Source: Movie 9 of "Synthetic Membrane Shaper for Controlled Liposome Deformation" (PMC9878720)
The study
The authors make cell-free liposomes by letting water-in-oil droplets sink through an oil/water interface into a hyperosmotic solution. DNA nanostars with cholesterol-linked oligos bind one side of the membrane and are used to shape the liposomes. Purified bacterial division proteins are then added to study how they interact with these membranes.

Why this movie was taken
It shows a dumbbell-shaped liposome (two lobes joined by a neck) prepared with FtsZ, the main component of the bacterial Z-ring, and its membrane anchor ZipA. In this setup the proteins are inside the liposome and the nanostars outside; ZipA attaches by its His tag to nickel-bearing lipids (2%). Magenta is lipid fluorescence and cyan is protein (the methods describe Alexa Fluor 488-labelled FtsZ). Single panel, one spinning-disk confocal plane through the liposome, stated frame rate 1 image/s. No clock or scale bar is visible in the frames seen; lobes in such preparations are typically in the low micrometre range.

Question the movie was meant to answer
Where is the protein on the membrane, and what do the membrane's shape and the protein signal do over time?

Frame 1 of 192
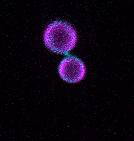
This dumbbell is a cell-free mimic of a constricting bacterium: a lipid bilayer whose two lobes meet at a narrow neck, with the division proteins ZipA and FtsZ inside. Hyperosmotic deflation leaves the membrane with more area than a sphere needs, and the DNA nanostars bound outside probably bias its curvature so that a neck is stable. FtsZ, a tubulin relative, polymerises with GTP into protofilaments but does not bind lipid itself; here ZipA, held by its His tag on nickel lipids, tethers it to the inner leaflet. In bacteria FtsZ filaments treadmill at midcell. The experiment asks whether FtsZ favours the neck, and whether neck and protein then persist or change.

At the start the neck is already formed, so this frame cannot show that FtsZ made it. Both lobes are nearly round and unequal in size. FtsZ signal lies along both rims, patchily, and dominates over lipid at the neck, consistent with enrichment on the constricted membrane. However, lipid signal is also weaker at other rim segments of similar orientation, perhaps from polarised dye excitation, so the ratio may overstate that preference. The neck looks continuous in FtsZ, but an open lumen is not resolved.

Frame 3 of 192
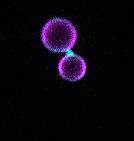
FtsZ is concentrated at the neck well beyond its level on either lobe. A compact patch there now outshines both rims, whereas at the start the neck was dim. This strengthens the earlier case for enrichment, which rested mainly on FtsZ dominating weak lipid signal: the protein signal is now high in its own right, without a matching rise in lipid. Dim lipid alone cannot explain that.

The jump took about one second and then held, which probably reflects the neck tilting into the confocal plane rather than new filament assembly. The larger lobe's rim sharpened and its outline widened slightly over the same interval, as expected if the section moved nearer its equator. FtsZ turnover in bacterial rings takes several seconds or longer. The lobes also swing relative to each other while staying joined, so the link is flexible. Filaments gathered on curved membrane and a protein clump lodged in the neck would look alike here; neither constriction nor a ring is resolved.

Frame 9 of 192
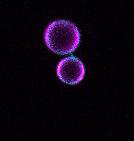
The two lobes are still joined, and the neck now looks like a slender, flexible tether carrying FtsZ. The bright patch fades to a faint trace within a second, a thin FtsZ-rich strand then bridges a clear gap between the rims around frame 6, and that too fades to the weak trace seen now. Such on-off changes within about a second, while the lobes swing and hold their size and spacing, fit a tether wobbling through the confocal plane better than FtsZ assembling and disassembling. The fading therefore does not show scission, and the lobes drift as a pair.

The strand refines my earlier reading: the compact patch was probably this tether seen foreshortened, making a single lodged clump less likely. The strand also lies roughly parallel to lipid-bright sides of the lobes, so polarised excitation alone poorly explains its weak lipid signal. FtsZ probably lines or bundles along a narrow membrane tube. Neither its lumen nor a ring is resolved, and nothing shows FtsZ narrowing it.

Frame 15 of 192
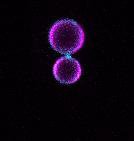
The neck survives its fade: FtsZ signal at the junction returned within a second, formed a strong oblique strand a second later, dimmed, then settled at an intermediate level now. This recovery supports the earlier view that the fading was loss of focus, not scission. The strand tilts differently from one second to the next as the smaller lobe swings in line beneath the larger, so the linkage probably pivots freely. At its brightest it reaches past the smaller lobe's nearest point and partly along its flank, suggesting that the tether is curved or attached off-axis, or that an FtsZ bundle extends beyond the neck.

Neither lobe visibly shrinks and their spacing stays nearly constant, so there is no sign of constriction. The rims also keep their FtsZ as the neck brightens, giving no hint of rapid recruitment from them. FtsZ's repeated return to the same junction argues for stable residence there, probably held through ZipA, though filament turnover within it would be invisible here.

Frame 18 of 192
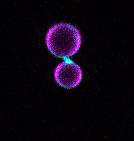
FtsZ stays at the junction through another dip: its signal thins for about a second, returns as a compact bridge, then becomes the brightest feature of the liposome, a thick oblique strand. The lobes keep their sizes and remain close together, so the neck probably swung through the confocal plane again; assembly or influx of FtsZ within two seconds is less likely, though not excluded.

The strand lies more oblique than the line between the lobe centres, and fainter FtsZ trails from its ends along the underside of the larger lobe and the shoulder of the smaller. This favours an off-axis neck, or FtsZ bundles running through it onto both lobes, over a ring confined to the neck.

FtsZ also forms a patch on the larger lobe, far from the neck, that brightens briefly, then appears weaker and slightly inside the rim before fading. This probably reflects a membrane-bound cluster turning out of the plane, so clustering is not exclusive to the neck. No narrowing is visible.

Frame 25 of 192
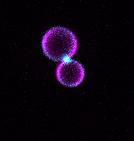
FtsZ now stays bright at the junction throughout the interval, without the deep fades seen earlier, so its residence there outlasts each swing of the neck. The FtsZ-rich structure first lies obliquely, shifts to one flank of the line joining the lobes, broadens, turns nearly upright and ends compact. The smaller lobe swings sideways meanwhile, so the neck is probably pivoting and bending, which fits the off-axis attachment proposed earlier.

The lobes also end closer together, their rims almost touching where a gap had separated them. Tilting out of the plane should shrink at least one lobe's section, yet both keep their size, so a flexible tether folding or slackening explains this better. Shortening driven by FtsZ cannot be excluded, but the uneven approach suggests fluctuation.

Lipid signal now overlaps FtsZ in the compact patch, consistent with protein on membrane, although the adjoining rims may contribute. Nothing resolves neck width or shows constriction.

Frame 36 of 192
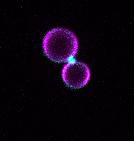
The tether still joins the lobes, and its slack comes and goes. The lobes part until a clear gap opens, close until their rims touch, then end slightly farther apart than they began, without changing size. This reversal argues against the earlier approach being progressive FtsZ-driven shortening and favours a flexible neck bending and swinging.

FtsZ nearly vanishes from the junction for several seconds, reappears as a faint strand, then brightens sharply within about a second. My last note made too much of its steady brightness, since this is the longest fade so far. The neck probably left the confocal plane again; complete disassembly followed by such rapid regrowth is less likely.

When the lobes next touch, FtsZ sits beside the contact, trailing along the smaller lobe's shoulder, before returning between them as a compact patch. The contact and the FtsZ-rich structure are therefore separable, which supports an off-axis, folded tether. Because lipid signal is weak in the displaced patch, a dense FtsZ bundle or clump within the neck remains possible.

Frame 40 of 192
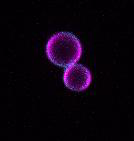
The neck probably folds and swings past the contact between the lobes, carrying its FtsZ out of the confocal plane. FtsZ stretches from a compact patch into an oblique strand on one flank of the junction, moves back between the lobes a second later as a dimmer patch, then drops to a faint trace on the opposite flank. The rims gain no matching FtsZ, so nothing suggests that it spread onto the lobes, although disassembly cannot be excluded.

Once FtsZ has faded, the lobes close their remaining gap at nearly constant size until their membranes touch. Lipid signal now forms one oblique band across the contact, probably two apposed rims too close to resolve; a widening neck should instead open a passage between two walls. Membrane contact therefore does not require strong FtsZ signal in the same plane, and FtsZ is not visibly pulling the lobes together.

This weakens my frame 25 reading: lipid overlapping the compact FtsZ patch could come largely from the touching rims.

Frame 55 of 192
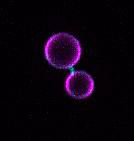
The tether probably unfolds and swings back into the confocal plane as the lobes come apart from their contact. FtsZ first sits as a weak patch on one flank of the junction, as a folded neck would, then is lost while a clear gap opens. It returns as a patch on the larger lobe's rim, possibly the tether's base, and by frame 52 forms a bright upright bridge that becomes a thick oblique strand a second later. The strand is now thinner, dimmer and more upright, but still reaches both rims.

The separation is uneven: the gap widens until about frame 50, roughly halves by frame 52 and then opens to its widest at frame 54. FtsZ is brightest during that brief approach and dim at the widest gap. The pairing could mean a slack tether returning to focus or FtsZ drawing the lobes together; the quick reopening favours fluctuation, but this episode cannot decide. The larger lobe's section widens by only about 3%, as expected if the plane moves nearer its equator. The clean parting of the membranes supports the frame 40 reading that the lipid band was two touching rims, not a widened neck.

Lipid overlaps FtsZ mainly at the strand's ends and is weak along its middle, so a membrane tube lined with FtsZ and a dense bundle inside the neck both remain possible.

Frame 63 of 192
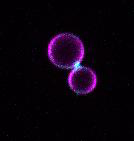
The FtsZ-carrying tether swings back into the confocal plane, then the lobes draw together around it. FtsZ first thins to a faint thread, then reappears within about two seconds as a bright patch against the larger lobe. It next forms a thick, upright strand across the gap, and a second later lies obliquely. Such quick reorientation again fits a pivoting neck better than filaments rebuilding.

The gap already narrows while FtsZ is only a thread, changes little while the strand is brightest, then mostly closes over the last three seconds at constant lobe size. FtsZ dims partway through this second approach before brightening into a compact patch. It can therefore be weak or strong as the lobes approach, so its brightness does not track spacing. The tether probably folds or slackens; pulling by FtsZ is not excluded.

Lipid overlaps FtsZ more as the rims converge, so this overlap cannot show that the neck itself is lipid-rich or open.

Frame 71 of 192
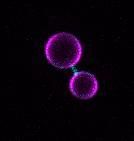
The tether probably unfolds and straightens, letting the lobes drift apart after their brief contact. FtsZ first slips to one flank of the junction and dims while the lipid rims touch, as in the frame 40 episode. It stays on that flank as a faint trace when the rims begin to part, then returns within about a second as a bright oblique bridge. Over the next three seconds the gap opens widely at constant lobe size, and FtsZ becomes a thin, dimmer strand still reaching both rims.

The extended strand now lies close to the line joining the lobe centres. This weakens my earlier off-axis attachment idea: the flank positions more likely came from a folded tether. The quick reversal of the last approach again favours fluctuation over steady FtsZ-driven shortening.

The strand's thinning may reflect the same FtsZ laid out over more length, or partial loss of focus; it is not evidence of constriction. Lipid remains weak along its middle, so tube and dense bundle are still not distinguished.

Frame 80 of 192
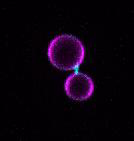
The tether keeps the lobes linked and turns through the confocal plane as the smaller lobe swings further beneath the larger one. FtsZ first thickens into a bright strand at frame 72, while the gap is still almost at its widest, then all but disappears a second later without the lobes drifting apart. It returns as a thread, forms a bridge by frame 76, fades again, then becomes a thick, upright strand within about a second. A bright strand at near-full extension shows that stretching alone, the alternative I raised at frame 71, does not set its brightness; focus or tether orientation explains these jumps better.

The gap narrows gradually over about nine seconds at constant lobe size. This could be tether slackening, tilt of the pair or slow shortening; earlier reversals favour fluctuation.

The strand starts near the line joining the lobe centres but ends to one side, without rim contact. My frame 71 note therefore dismissed off-axis attachment too readily: the tether may bend, or its base may shift as a lobe rotates or along fluid membrane. Lipid remains weak mid-strand, and no constriction is resolved.

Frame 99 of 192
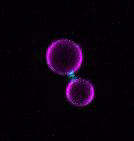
The FtsZ-carrying tether keeps flexing, and the lobes move apart again at constant size, reversing the gradual approach of the last note. That reversal further favours slackening or tilting over slow FtsZ-driven shortening. The gap opens within about three seconds, narrows over roughly the next six, then reopens and holds.

FtsZ alternates between a thin oblique strand and a thicker, more upright one, and both forms appear while the gap is open, so the thickness probably reports the tether's tilt and focus more than its extension. It nearly vanishes twice: at frames 90-91, before jumping back to a strong strand within a second, and again for about three seconds from frame 96, before returning as a broad bridge. The lobes barely change spacing through these fades, so the tether probably left the plane; complete disassembly and regrowth is less likely.

A fainter FtsZ patch also crosses the far side of the larger lobe around frames 83-87, so clusters still form or drift away from the neck. The strand ends close to the line joining the lobe centres, which suits bending or rotation. Lipid overlaps FtsZ mainly at the bases; no narrowing or scission is resolved.

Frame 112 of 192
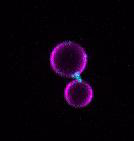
The FtsZ-carrying tether goes through another full flex and holds the lobes together throughout. The gap narrows over the first few seconds, widens until about frame 108, then narrows to roughly half its starting width, with the lobes unchanged in size. This again fits bending and slackening of a soft membrane tether rather than one-way shortening.

FtsZ fades to a trace, then returns within two seconds as a thick upright strand. It thins at the widest gap and brightens by frame 110 as the gap closes, as if the same protein were spread over more tether length. A second later, however, it drops to a trace with the lobes close together, and it is back as a broad strand now at nearly the same spacing. Stretching therefore cannot explain its brightness; movement through focus probably dominates.

The strand's ends wander over both lobes, by roughly 20-25 degrees of rim, so neither base looks fixed in this plane. FtsZ overlaps lipid where it broadens at the larger lobe, probably the tether's base. No narrowing or scission is resolved.

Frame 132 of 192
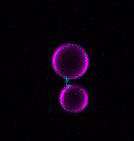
The FtsZ-carrying tether swings across the facing surfaces of the lobes while still holding them together. FtsZ is almost lost from the gap for about four seconds, returns by frame 117 as an extended strand, and thickens into a compact oblique bridge at frame 123 as the lobes close most of the gap. It dims for a second, then lengthens into an upright strand by about frame 125 as they part again.

Within the next four seconds, the strand crosses from one flank of the line joining the lobe centres to the other, and its ends shift the same way on both lobes; it returns to the midline, then swings out once more. Rotation of the pair about its long axis could produce this if the tether is attached off-axis. Its bases sliding through fluid membrane is another possibility.

The lobes end slightly farther apart at constant size, and the strand is dim but still reaches both rims. The early faint thread and a strong strand occurred at almost equal spacing, so focus or orientation probably explains much of the dimming. No FtsZ-driven constriction or scission is visible.

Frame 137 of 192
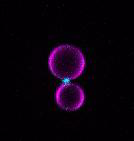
The FtsZ-carrying tether probably folds or tilts as the lobes draw together, gathering its protein into a compact bridge. FtsZ first broadens while still dim, then forms a bright oblique strand as much of the gap closes by frame 134. A second later it drops to a faint trace on the flank, while the smaller lobe swings almost directly beneath the larger. It then jumps back as the brightest feature of the liposome, and this patch persists to the current frame.

The dim trace and bright patch occur at nearly the same spacing, so shortening alone cannot explain the brightening; return to focus or a more foreshortened tether fits better than filament assembly within a second. The patch also lies nearer the line joining the lobe centres than the strand did, so the flank position was again temporary, consistent with bending or rotation.

Lobe sizes hold and a narrow gap remains, giving no sign of exchange between lobes or of constriction. Some lipid overlaps the patch, but the neighbouring rims may supply it.

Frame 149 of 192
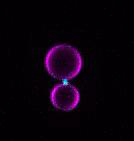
The tether stretches and folds once more while swinging across the junction, and the smaller lobe comes to lie almost directly beneath the larger. FtsZ first changes from a compact patch into a narrow upright strand on one flank, meeting the smaller lobe's shoulder, dims around frame 141 and returns as a thick bridge there by frame 143. It then crosses to the opposite flank within about three seconds, spreading briefly into a more diffuse signal on the way, and is compact and central again by the current frame.

The gap widens about fourfold by frame 142, then almost closes by frame 148, with lobe sizes constant, so the linkage again lengthens and slackens reversibly. FtsZ is bright at both the open and the nearly closed gap. The tether probably rotates, bends and crosses the focal plane; some internal rearrangement of filaments cannot be excluded.

FtsZ remains visible at the junction throughout. The rims have faded to about a quarter of their starting FtsZ signal while their lipid has barely changed, which probably includes bleaching of the FtsZ dye. Lipid overlaps FtsZ chiefly where it meets the smaller lobe, perhaps marking the tether's base. FtsZ's narrower final patch is not evidence of constriction, because neither the neck's lumen nor its walls are resolved.

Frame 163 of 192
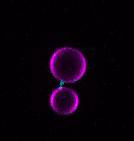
The two lobes keep pivoting around the FtsZ-carrying tether, which stretches and slackens once more without letting go. FtsZ broadens from a compact bridge into a flared one by frame 151, then narrows into a strand as the gap widens until about frame 156. The gap then closes roughly halfway back at constant lobe size, unevenly, again a reversible fluctuation.

A faint FtsZ patch on the larger lobe's rim can be followed on and off from frame 155. Between frames 156 and 158 it and the tether's base end up shifted the same way by similar angles, as if the lobe had rotated, but at frame 157 the patch swings well back, and by frame 160 it has moved much closer to a nearly stationary base. Their separation along the rim varies from about 30 to 80 degrees, so simple rotation of the lobe in this plane cannot explain both. Out-of-plane rotation, or patch and base drifting through fluid membrane, remains possible.

FtsZ at the neck dims at frames 157-158, recovers by 161, nearly vanishes for a second and is only partly back now, as expected from tether focus or tilt. Lipid overlaps it repeatedly at the smaller lobe, strengthening the idea of a base there. No constriction is resolved.

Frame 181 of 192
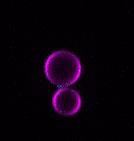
The tether pivots and folds again as the lobes draw closer, and their rims touch around frames 176-178 before ending almost touching. FtsZ first brightens on one flank as a thick strand, then by frame 169 lies just past the line joining the lobe centres with the opposite tilt. Three seconds later it slants from the first flank, then becomes a bright patch there that lasts until frame 176. It drops to a trace for two seconds during the contact, returns at frame 179 as a bright patch and fades to a trace again by the current frame. Spacing and lobe sizes change little through this blink and the rims gain no FtsZ, so loss and return of focus is likelier than dispersal or disassembly.

At frame 172, FtsZ and lipid coincide in a bright spot on the larger lobe's rim, away from the neck, probably a membrane-bound cluster passing through the plane. It is gone a second later, so it adds no test of lobe rotation. The closer approach resembles earlier reversible ones; FtsZ-driven shortening is not shown.

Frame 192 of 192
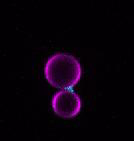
The FtsZ-carrying tether returns to strong signal after another spell out of focus, as the lobes touch and part once more. FtsZ reappears briefly as a modest patch at frame 182, then stays weak, partly as a small spot overlapping lipid at the contact, while the rims touch around frames 183-186 and begin to part by 187. It then jumps within about a second to a bright, compact bridge as the gap opens, without matching loss from the rims. Filament regrowth that fast is unlikely, though brightness alone cannot exclude local rearrangement. By frame 190 lipid overlaps the bridge where it meets the smaller lobe, again suggesting a base there. In the last two seconds the lobes close almost to contact at constant size and FtsZ swings to the opposite flank from frame 181, as a folding or rotating tether would.

Across the recording, FtsZ repeatedly returns to the neck, which flexes, persists and never visibly severs, while FtsZ signal fades gradually on the rims and more weakly in the neck's bright episodes. Progressive constriction is not seen. Because the neck was there from the start, and its lumen is unresolved, this movie cannot show whether FtsZ formed it, stabilises it or simply accumulates there.

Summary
This dumbbell is a cell-free mimic of a constricted bacterium. DNA nanostars outside probably help hold a neck in a deflated membrane, while ZipA inside anchors FtsZ filaments to the inner leaflet. The neck already exists at the start. FtsZ becomes its dominant signal by about 1 s (frame 2), probably as the neck tilts into focus.

Over the next three minutes the neck behaves like a slender, flexible tether. The lobes touch repeatedly (about 24, 33, 40, 64, 176 and 184 s) and part between contacts, most widely at about 70 s, when the gap reaches about half the smaller lobe's radius; they end almost touching. Their sizes stay nearly constant. FtsZ alternates between compact patch, extended strand and faint trace, often within a second. Bending and rotation through the focal plane explain this better than assembly and disassembly. FtsZ always returns to the junction and remains there at 191 s. No scission, irreversible shortening or visible constriction occurs.

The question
The movie answers partly. FtsZ lies along both lobes but concentrates at the neck, clearly so at frames 25, 72 and 188; weaker patches appear elsewhere on the larger lobe (around frames 16, 84, 157 and 172). The dumbbell shape persists, while the gap between lobes opens and closes reversibly (compare frames 25, 71, 142 and 185). Neck FtsZ fluctuates without a consistent relation to spacing across the movie: traces and bright patches occur at nearly equal gaps (frames 111–112, 135–136).

One confocal plane cannot separate changes in FtsZ amount from movement out of focus. The movie does not show whether FtsZ forms, narrows or stabilises the neck, nor whether its lumen is open. In protein-free dumbbells from the same study the lobes also swing about their necks, so that motion does not need FtsZ. In other work, FtsZ bound outside vesicles coiled soft membrane tubes into springs, which its GTPase activity compressed (PMC8175707); neither is resolved here.

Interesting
First, the rims lose about four-fifths of their FtsZ signal, smoothly, with a decay time of about a minute, while rim lipid falls by only about a tenth. The neck's bright episodes also weaken, about threefold or more, since the earliest are at the display limit. A fall at both sites fits bleaching of the FtsZ dye, though detachment could contribute; migration from rims to neck is not needed. Confidence in the drop is high, in its cause moderate. Varying the light dose, and photobleaching the neck to measure exchange, would test it.

Second, lipid signal is weak mid-tether where FtsZ is strong (frames 53 and 72). This could mean a narrow tube lined with FtsZ or a dense bundle filling it. The pattern is fairly clear, its cause uncertain. Super-resolution or electron microscopy, and photobleaching a soluble lumenal dye in one lobe, would test whether the neck is open.

Third, an FtsZ patch on the larger lobe moved relative to the tether's base (frames 155–164), their separation varying from about 30 to 80 degrees. In-plane rotation of the whole lobe cannot explain that; out-of-plane rotation or drift through fluid membrane could. Confidence is low. Tracking membrane-bound landmarks in three dimensions, with and without FtsZ, would distinguish them and show whether FtsZ stiffens the tether.

